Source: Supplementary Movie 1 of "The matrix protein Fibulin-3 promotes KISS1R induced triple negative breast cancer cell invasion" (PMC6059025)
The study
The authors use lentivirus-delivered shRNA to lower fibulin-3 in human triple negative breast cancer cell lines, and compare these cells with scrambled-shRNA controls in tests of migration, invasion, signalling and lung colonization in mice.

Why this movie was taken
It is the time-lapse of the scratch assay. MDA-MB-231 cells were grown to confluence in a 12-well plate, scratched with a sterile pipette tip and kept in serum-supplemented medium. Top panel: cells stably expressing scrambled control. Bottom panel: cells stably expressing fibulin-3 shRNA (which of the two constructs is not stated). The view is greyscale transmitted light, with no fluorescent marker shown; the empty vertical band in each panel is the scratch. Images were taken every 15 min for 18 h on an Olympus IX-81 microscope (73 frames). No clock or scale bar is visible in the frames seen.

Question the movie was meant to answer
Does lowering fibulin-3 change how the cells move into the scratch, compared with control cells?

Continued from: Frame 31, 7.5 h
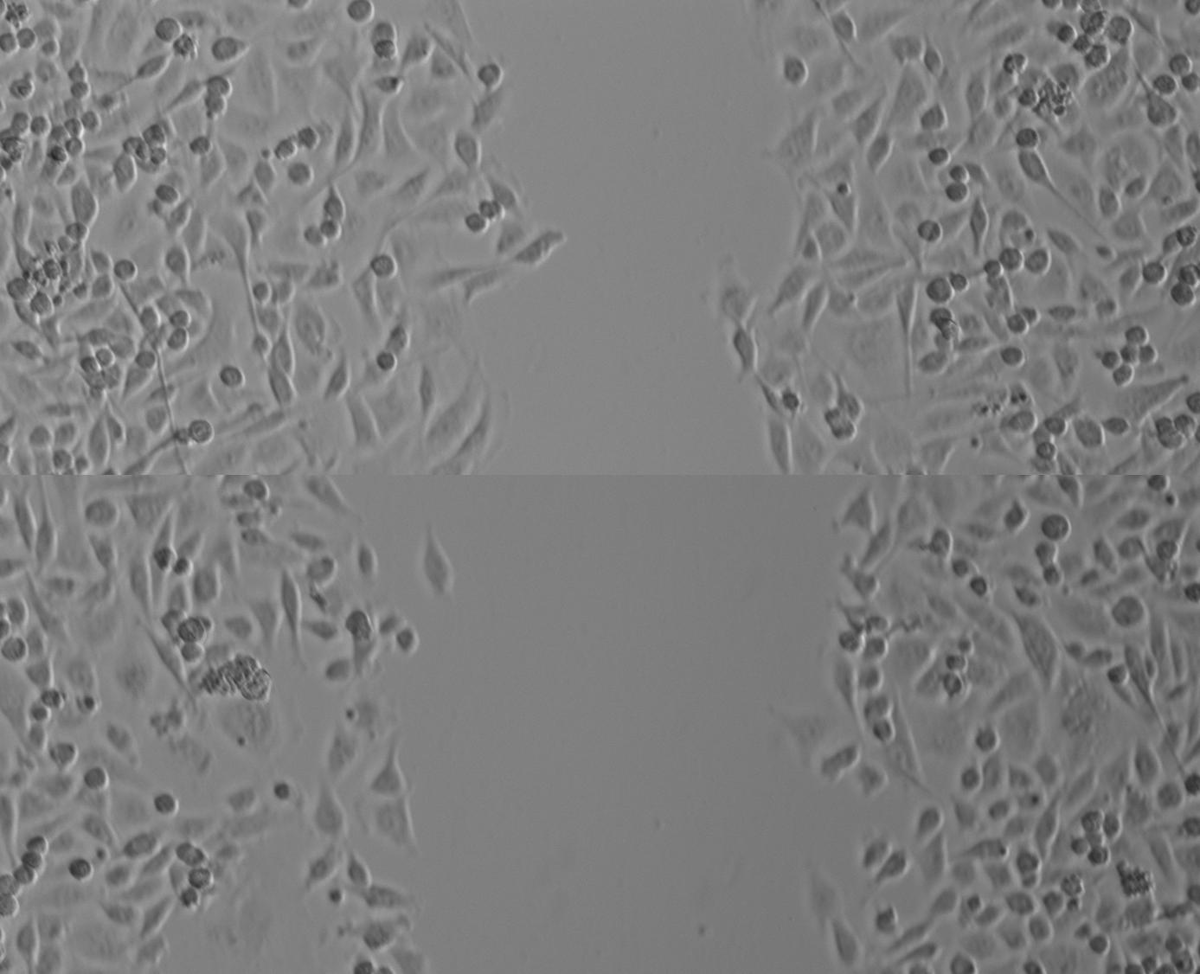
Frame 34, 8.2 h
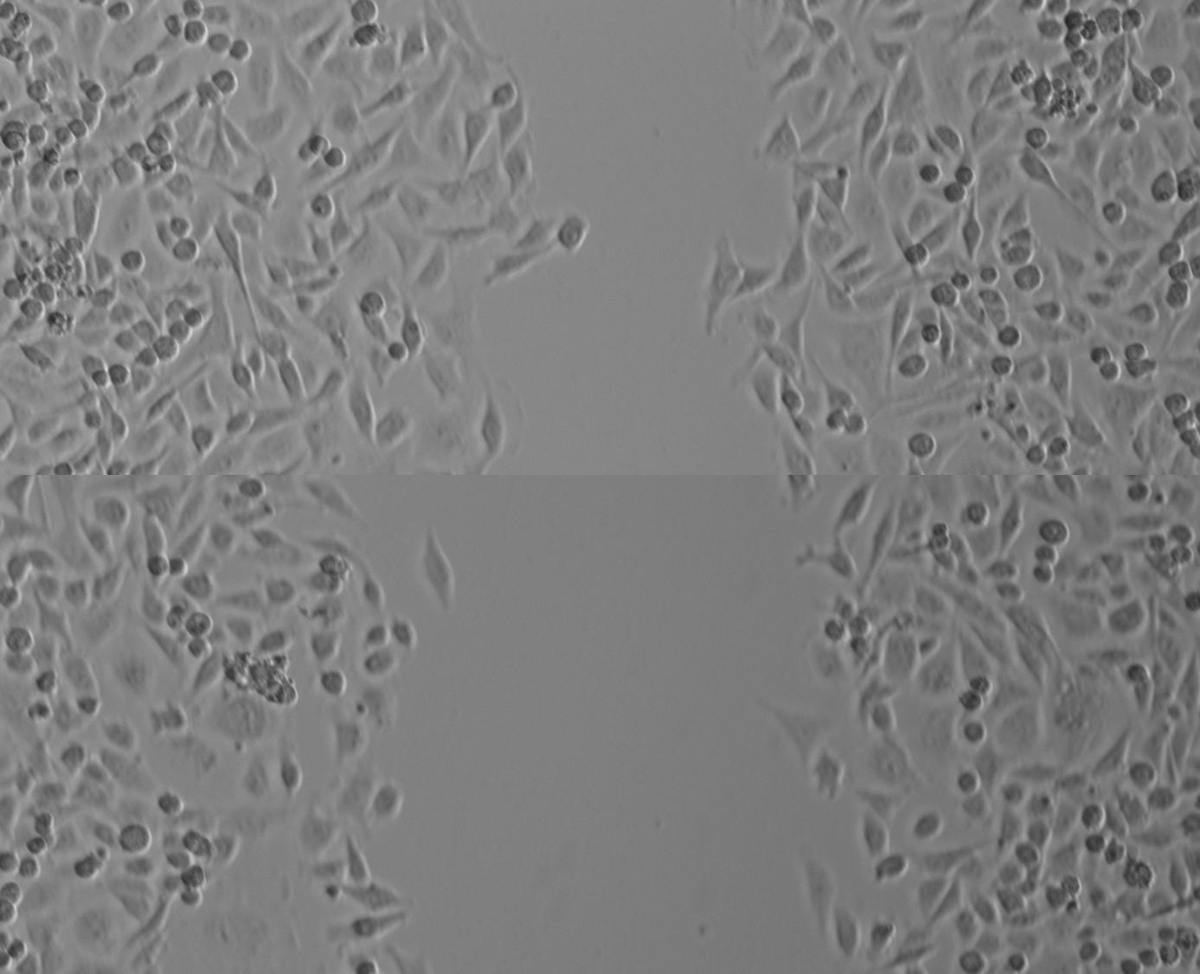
Control cells gain ground this time mostly along the upper left edge, where several elongated cells move forward together, while leadership shifts between cells. The left leader, just ahead of two elongated followers, has rounded up and stays round, so it has let go of much of its adhesion, possibly for mitosis. The two daughters beside it are no longer visible as round cells and have apparently respread, renewing the front. Opposite, a control cell rounds at 7.8 h but is spread again by 8.0 h. With no clear division, this looks like transient rounding and quick re-adhesion.

Knockdown cells behave differently at their two edges. On the right, where the front gains nearly as much as the control's right edge, one cell draws a broad lamella into a thin, pointed process, a neighbour follows, and another sends out a branched process higher up. On the left, which gains nothing, an edge cell retracts its tails and becomes compact, and the isolated cell barely moves. The dark round cell that had travelled along this edge has passed back over the sheet, still rounded, so it is probably poorly attached. Poorly stabilized protrusions could explain the stalled left front, though that sheet remains sparse.

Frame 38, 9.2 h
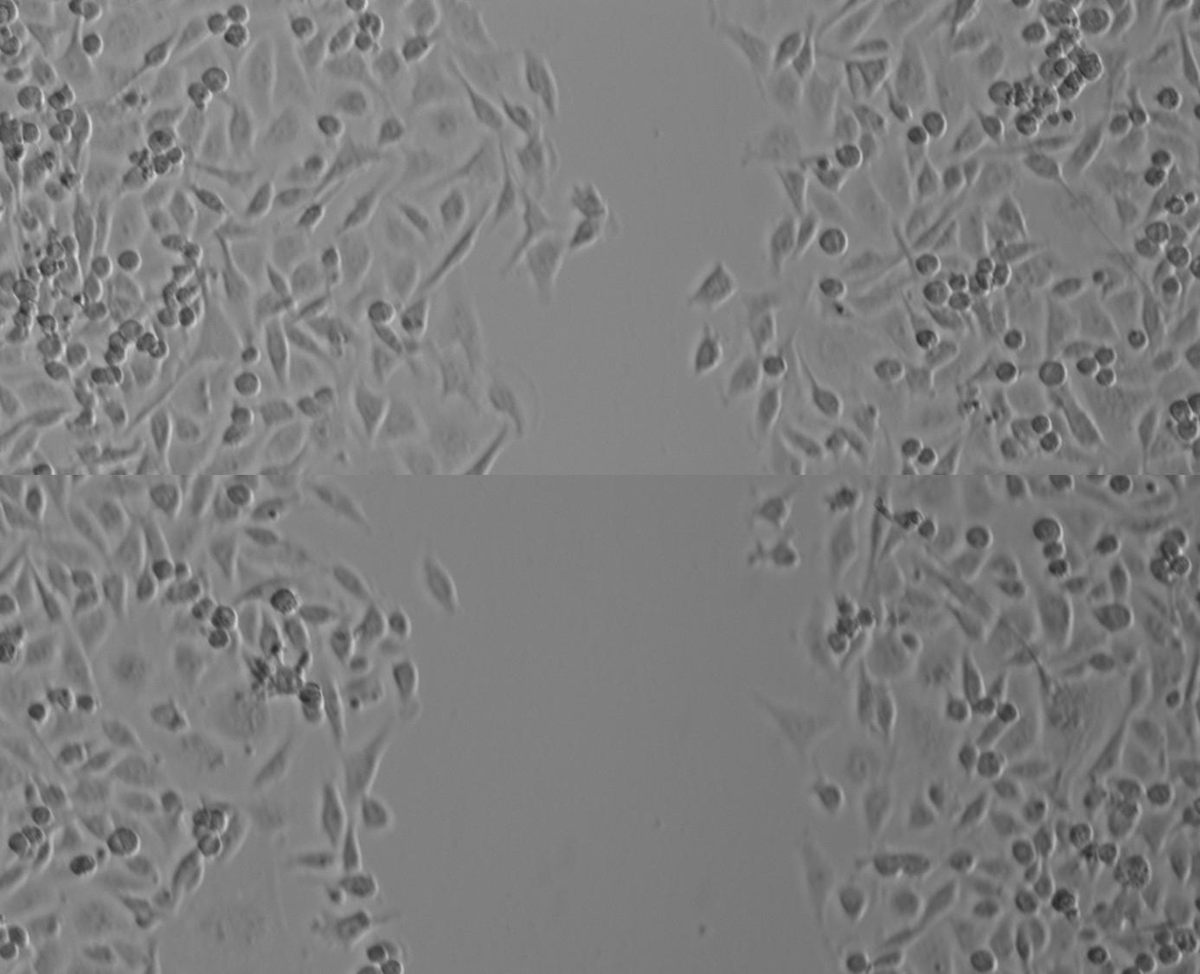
Control cells make their clearest gain in a while, because leaders on both sides resume crawling. The left leader, round since 7.8 h, spreads thin ruffles again without any visible division, so its pause looks like transient rounding. Of the two elongated cells behind it, one pulls in its tail and draws up against the leader as a compact cell, while the other flattens just behind. Opposite, the branched group resolves into two cells that break away from the sheet, and the upper parts of both edges also move in.

The knockdown's right edge makes a real advance near the top, where two irregular, branched cells move well ahead, but the triangular cell lower down stays put. On the left, several cells stretch into spindles lying mostly along the edge, and the isolated cell scarcely moves. They can elongate, then, but are poorly aimed across the gap. The blebbed corpse behind them loosens, and by 9.2 h neighbours crowd over and against it, hiding part of it.

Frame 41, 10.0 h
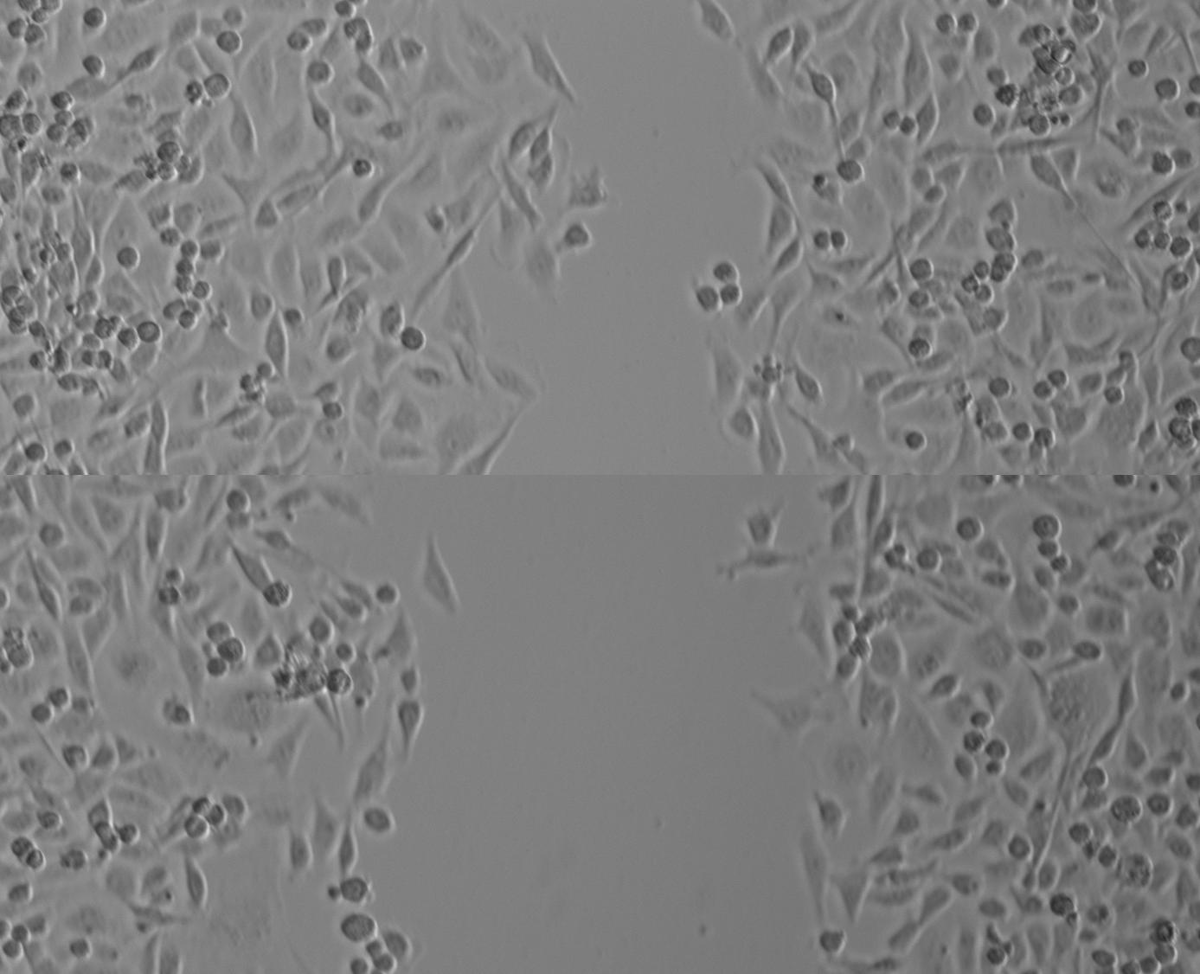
Control cells add little ground this time, and one of their leaders stops to divide. Of the two cells that broke from the right sheet, the upper one is round by 9.5 h and is replaced by two round daughters at 10.0 h. This is mitosis, probably with adhesions loosened while the spindle works. Its partner crawled toward it and also rounded, so three round cells now sit together. Another round cell behind them, in the right sheet, has divided by 9.5 h. Opposite, the leading pair has parted, one flat and ruffled, the other compact, while elongated cells near the top of both edges still push inward. A round control cell just behind the right edge broke into blebs within 15 minutes, probably apoptosis.

The knockdown's lower leader on the right stretches into a long spindle across the gap, though its body shifts only slightly. The triangular cell holds still, and the isolated left cell lengthens along the gap instead. An irregular left-edge cell also rounded, possibly for mitosis. The corpse behind that edge is still a blebbed mass, so its neighbours have not cleared it.

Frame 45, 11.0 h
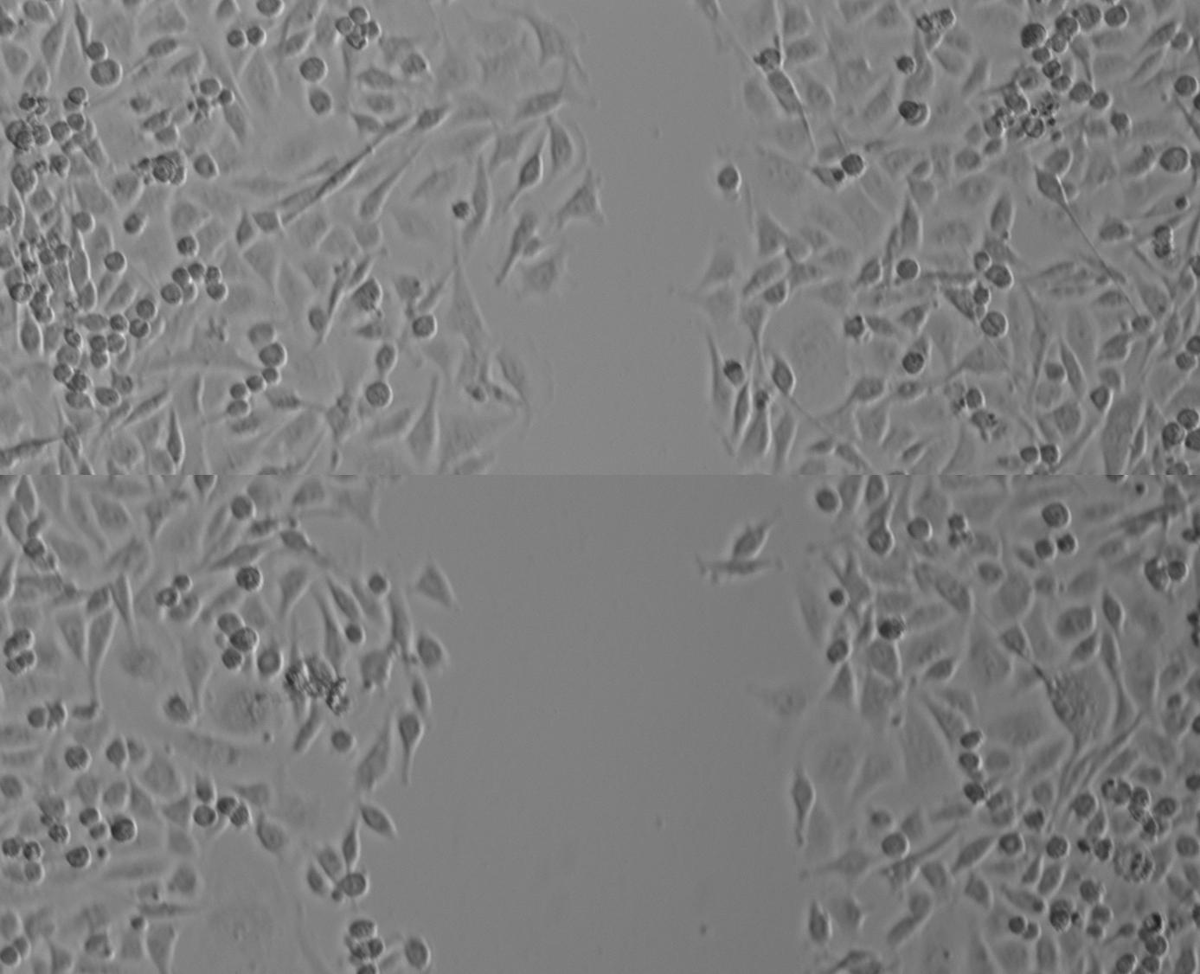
Control cells that paused to divide are now back in the migrating front. The three round cells ahead of the right sheet are gone as round cells by 10.5 h. Spread cells hold that position, one extending a long process by 10.8 h that gives way to a thin, flat lamella by 11.0 h. This fits rapid rebuilding of adhesions after mitosis. On the left, the ruffled leader settles into a triangle and the compact one beside it flattens, so the front fills in although its tips gain little. Another right-edge cell has rounded and lost its processes.

Knockdown cells also gain some ground. Their left edge, almost static since about 5 h, begins to move again as an edge cell emerges and the oval cell below it elongates. On the right, the two upper leaders draw together and shift further inward, one still stretched across the gap, yet the triangular cell thins in place. The isolated left cell shortens into a triangle without crossing. The knockdown's lag at this stage is thus mostly inherited from earlier hours, and what halted its left edge for so long remains open, sparse packing included.

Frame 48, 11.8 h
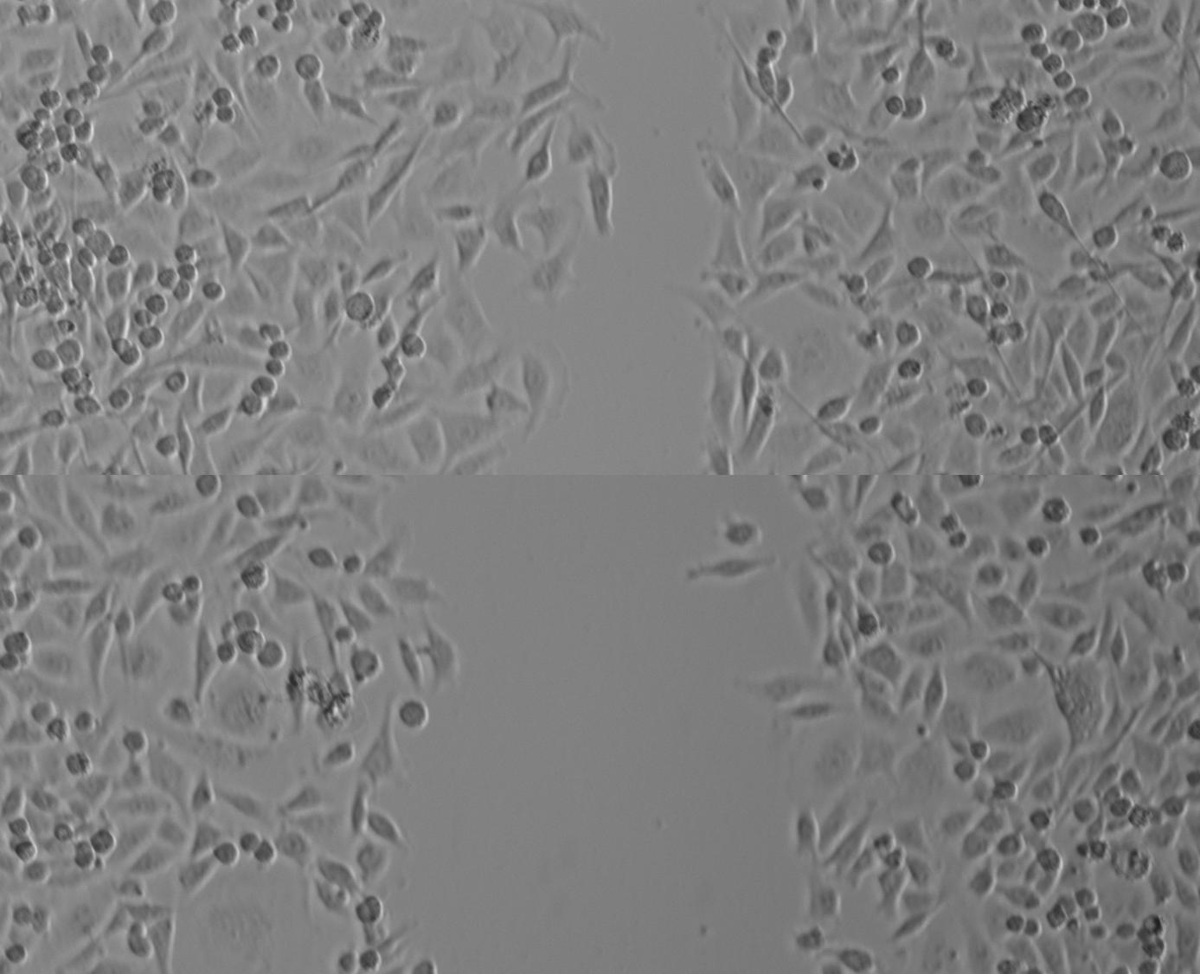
Control cells keep closing the gap through small gains and changes of direction. The triangular left leader swings round into a spindle lying along the gap by 11.5 h, with a thin neighbouring lamella beside it. Its reach is probably being spent turning rather than crossing. Lower down, a broad cell slides slightly forward behind a smooth lamella. The rounded right-edge cell elongates from 11.2 h without a visible division, which is transient rounding. Behind that edge, another round cell blebs violently from 11.5 h; whether it is dying or rounding abnormally cannot yet be told.

Knockdown cells show real motility at both edges. On the right, the stalled triangular cell now stretches into the gap, and a neighbour comes up beside it as a second spindle. On the left, the edge keeps creeping forward: an oval cell opens into a fan, and neighbours reach the isolated cell as it slips back. Two others stop crawling: a tailed left-edge cell rounds by 11.5 h, possibly for mitosis, and the upper right leader shortens into an oval by 11.8 h. The knockdown gap remains much wider, so these cells can protrude and follow, but this does not make up the ground lost earlier.

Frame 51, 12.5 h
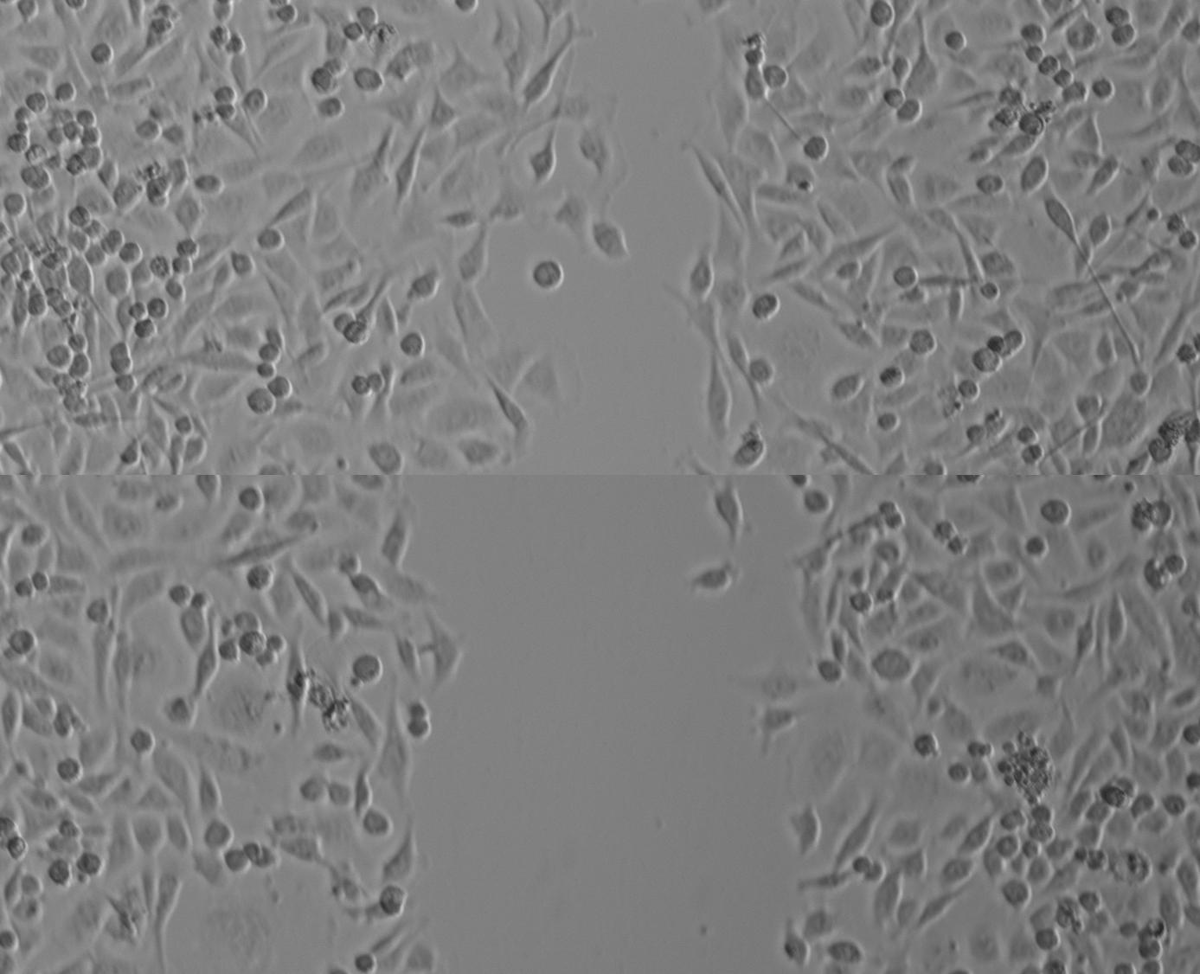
Control cells keep narrowing the gap by small steps, although leaders again stop to change shape. The spindle that had turned along the left edge shortens into an oval and shifts slightly inward, while a flat cell lower on that front draws in by 12.2 h and is fully round by 12.5 h, probably entering mitosis. Opposite, one cell pushes a spindle obliquely into the gap and another emerges below it. The cell that had been blebbing behind that edge is smooth and round again by 12.2 h, so blebbing alone did not mean death.

In the knockdown, the rounded left-edge cell divides by 12.0 h, confirming mitosis; its daughters stay round. The upper-right leader instead respreads into a spindle without dividing. It now points along the gap, while its partner shortens. Lower down, one of the paired leaders pulls its body inward and branches, a genuine local advance.

A large, granular knockdown cell deep in the right sheet collapses into blebs between 12.2 and 12.5 h, probably apoptosis. Being far behind the front, its loss hardly explains the wider gap.

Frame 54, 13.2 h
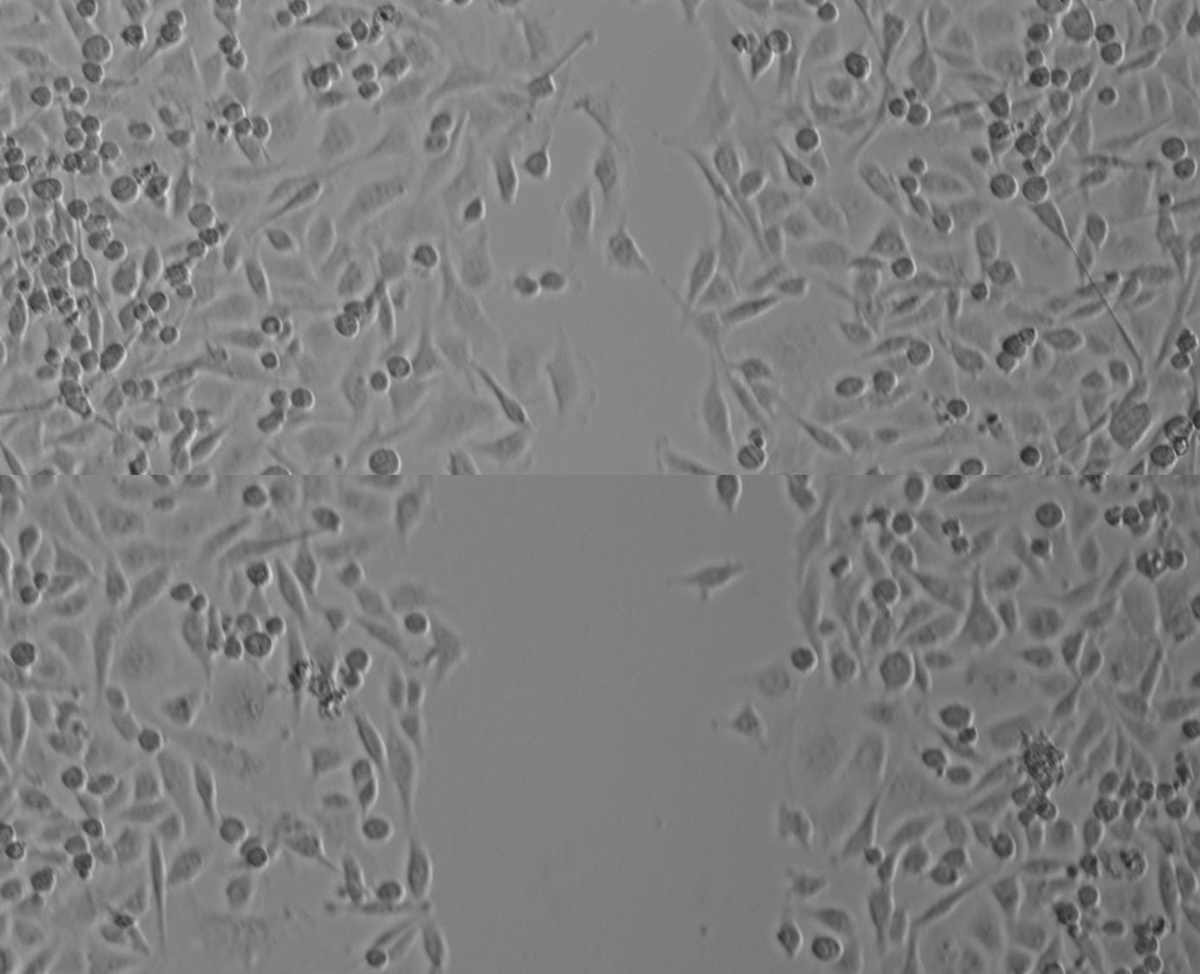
Control cells from opposite edges are now close enough to touch. The oval left leader becomes triangular by 13.0 h and sends a thin process across the remaining space, apparently reaching the tip of a right-edge spindle by 13.2 h; the view cannot show whether adhesions form there. A flat cell lower on the left slides inward behind its lamella, and a right-edge cell extends a broad process. The round control cell was indeed in mitosis, since two daughters replace it at 13.0 h.

Knockdown cells still convert shape change into little closure. The left-edge daughters respread from 12.8 h into small spindles lying along the edge, and a large round cell behind them divides, so proliferation continues there too. On the right, the branched leader does pull its body inward, but the upper one stretches across the gap without moving its centre, and its partner shortens and withdraws along the gap. This again suggests protrusion poorly coupled to traction, though local density could contribute.

